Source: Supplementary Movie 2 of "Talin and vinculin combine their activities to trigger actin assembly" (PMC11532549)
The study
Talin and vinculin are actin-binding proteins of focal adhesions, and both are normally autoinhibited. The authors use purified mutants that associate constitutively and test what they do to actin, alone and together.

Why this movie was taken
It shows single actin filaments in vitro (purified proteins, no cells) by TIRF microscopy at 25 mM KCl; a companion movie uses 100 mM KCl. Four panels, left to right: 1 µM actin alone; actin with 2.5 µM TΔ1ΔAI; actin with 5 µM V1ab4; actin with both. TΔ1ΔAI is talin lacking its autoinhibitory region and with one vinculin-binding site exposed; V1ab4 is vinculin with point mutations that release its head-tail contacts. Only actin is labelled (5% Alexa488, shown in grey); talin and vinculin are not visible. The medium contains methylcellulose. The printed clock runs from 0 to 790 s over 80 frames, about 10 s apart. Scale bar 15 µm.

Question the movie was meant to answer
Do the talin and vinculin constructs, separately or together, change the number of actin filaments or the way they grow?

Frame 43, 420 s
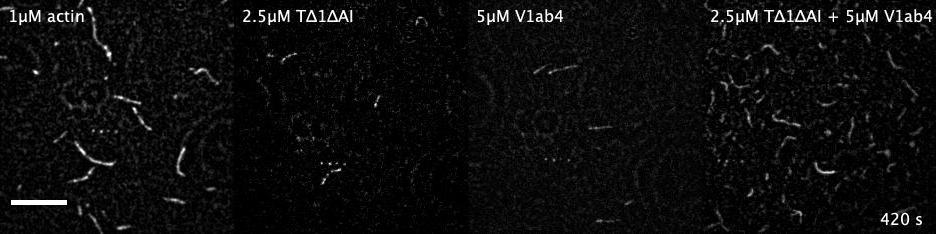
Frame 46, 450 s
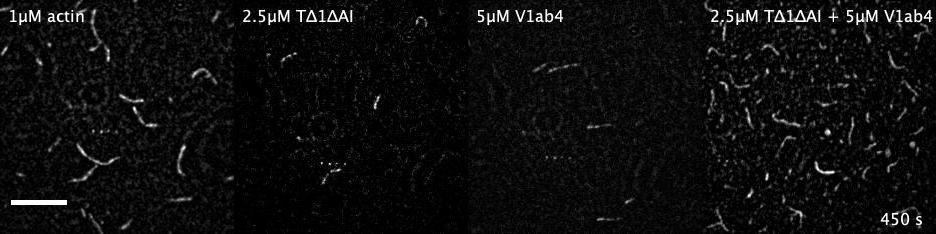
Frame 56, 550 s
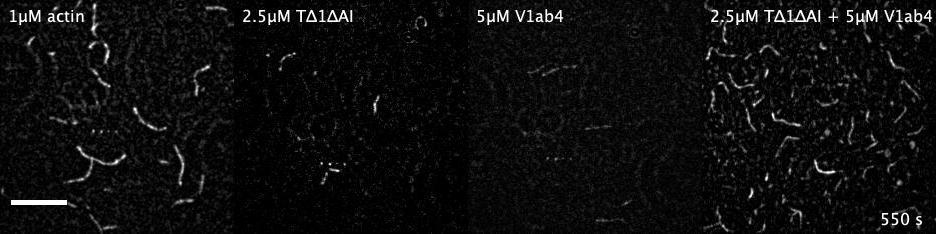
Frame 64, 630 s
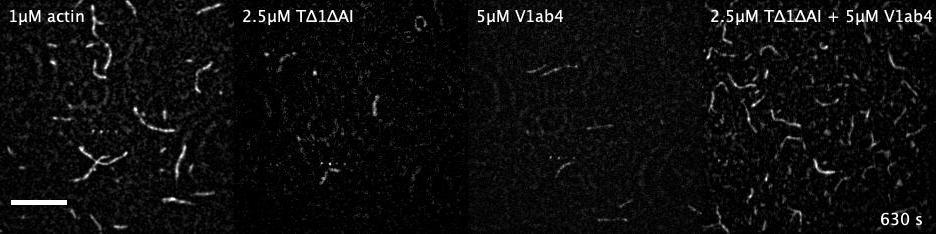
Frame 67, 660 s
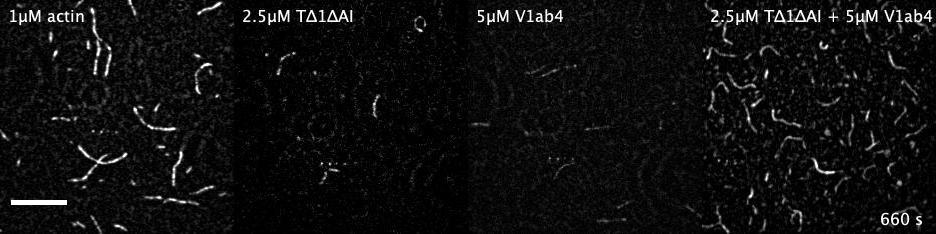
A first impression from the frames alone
A filament piece released by apparent breakage does not grow for about 400 s, although its partner and the monomer pool support steady growth. The upper piece measures roughly 6.5-7 µm at 380-420 s, about the same at 550-600 s, and still about 6-7 µm at 700-790 s, by my rough readings from the close-ups. Over the same period the lower piece roughly doubles, at about 8 subunits per second, so monomer is not limiting. If a filament growing at its lower end had broken, the upper piece should carry a fresh barbed end at the break and gain about 9 µm by the end. Note 5 assumed this new end could elongate, and the later frames do not support that. Either the break left an end that cannot elongate (photodamage or a blocked protomer would do it), or this was a separate, already arrested filament abutting the growing one. Both readings change how filament number and growth in the control are interpreted.

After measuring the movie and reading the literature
Broken-off actin piece never grows again
A growing actin filament snapped in two, and the piece that should have gained a fresh growing end kept the same length for nearly seven minutes while its partner more than doubled.

The observation is real, for one filament. In the actin-alone panel a filament separates into two at about 380 s. The upper piece is followed to the end as it drifts and swings free, and its speckles show it is one object (0.97 same orientation, 0.45 reversed). Over 410 s its length is 7.95 +/- 0.28 µm with no growth, while its partner grows from 7.2 to about 17 µm. Equal growth would have added about 10 µm, so the measurement could not have missed it.

The reader left open whether this was a break or two filaments touching. A break is favoured: 15.0 µm before and 15.9 µm after, with two extra blurred ends; light of 5844 before and 5769 after; no doubled intensity at the junction. Speckle stays fixed to the upper end before the break, so growth was at the lower end. Against this, the filament was flat for 40 s and then jumped to 8.0 µm, and broke about 0.9 µm beyond that first tip, so a weak annealed junction or an abutting filament is not fully excluded.

The lower end is inferred to be barbed, since pointed ends barely grow at 1 µM (authors' statement). The break should therefore have given the upper piece a barbed end, and it did not elongate. Why is untested: a damaged protomer is the simplest cause, but there is no light-dose series, polarity marker or contaminant control.

It repeats once. In the Movie 3 control a filament growing at its right end breaks, with light conserved and the left piece matching its parent at 0.97. That piece does not grow for 80 s, when 1.8 µm was expected. The case is weaker: follow-up is short and the right-hand piece also hardly grows. Movie 1 shows no clear break. So 2 of 2 breaks with usable follow-up left a non-growing piece; a third was too late to test.

I found no mention in the source paper. Fig. 3 shows the control at 790 s, rates between pauses and density; the peer-review file discusses only surface sticking. The phenomenon is already in print: PMC4375888 describes a fragmentation whose new barbed end does not elongate, with tethered filaments at 400 nM actin. What is left is a cleaner example with actin alone and a growing partner. It adds a small caution about counting filaments in controls and leaves the much larger nucleation effect (Fig. 3G) untouched.

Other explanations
(1) Two separate filaments, an arrested one abutting a growing one: about 12%. For: flat at 6.6-6.8 µm in f1-5, jump to 8.0 µm by f8, faster than the mean rate, as annealing of an oligomer could give; the break lies about 0.9 µm beyond the first tip; the lower piece's upper end stays pinned near (134,107), where an anchor could have held two tips. Against: smooth bending as one rod for over 300 s, length excess only 0.9 µm, and a pre-break junction intensity of 165-188 against about 265 for summed overlapping ends. A break at an annealed junction would be a form of the main explanation.
(2) Surface sticking: about 5%. The piece drifts and swings freely; a bound contaminant at the tip is not excluded.
(3) Growth out of the TIRF layer, or growth with repeated breakage: below 3% (conserved speckle and length).
(4) Monomer depletion: excluded by the partner.
(5) Trace capping contaminant: about 10%, overlapping with the main reading; untested. It must cap the new end within seconds and hold over 400 s while the partner's end stays free.
(6) Reversed polarity: below 3%; it would need fast pointed-end growth.

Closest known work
PMC4375888 (eLife 2015, text and legends opened; its figure not viewed): Fig. 5B legend describes a fragmentation at 488 s after which 'the newly created barbed-end does not elongate'. Same: a break seen in TIRF with no growth from the new barbed end. Differs: 400 nM actin, treadmilling, side-binding tethers (filamin raised fragmentation, 20 of 197 filaments, against fewer than 1 per 200). What is left as new: actin alone at 1 µM, a growing partner as internal control, 410 s of follow-up. It also says that growth pauses were seen by Kuhn and Pollard 2005 and Fujiwara et al. 2007 and attributed to artefacts, and discusses light-induced dimerisation (Niedermayer et al. 2012); those three were not opened.
PMC10216264 (opened): TIRF with crowders; my terms found nothing on pauses or breakage.
PMC9252579, PMC9538341: search openings only (severing and annealing model; light/ROS and actin).

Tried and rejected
Replacement by another filament (speckle 0.97 vs 0.45 reversed). Long overlap of two filaments (conserved length and light, junction not doubled). Monomer depletion (partner grows). Growth at the upper end before the break. Third break, vertical filament at f75-76: 5.6-5.8 µm for three frames, fourth trace (4.2 µm) unreliable at a crossing, too short to test. Movie 3 right-hand piece, which should keep the old growing end, stays near 5 µm and jumps to 6.8 µm at f78: it is not a growing-partner control there, which weakens the second case. Movie 1: no break found.

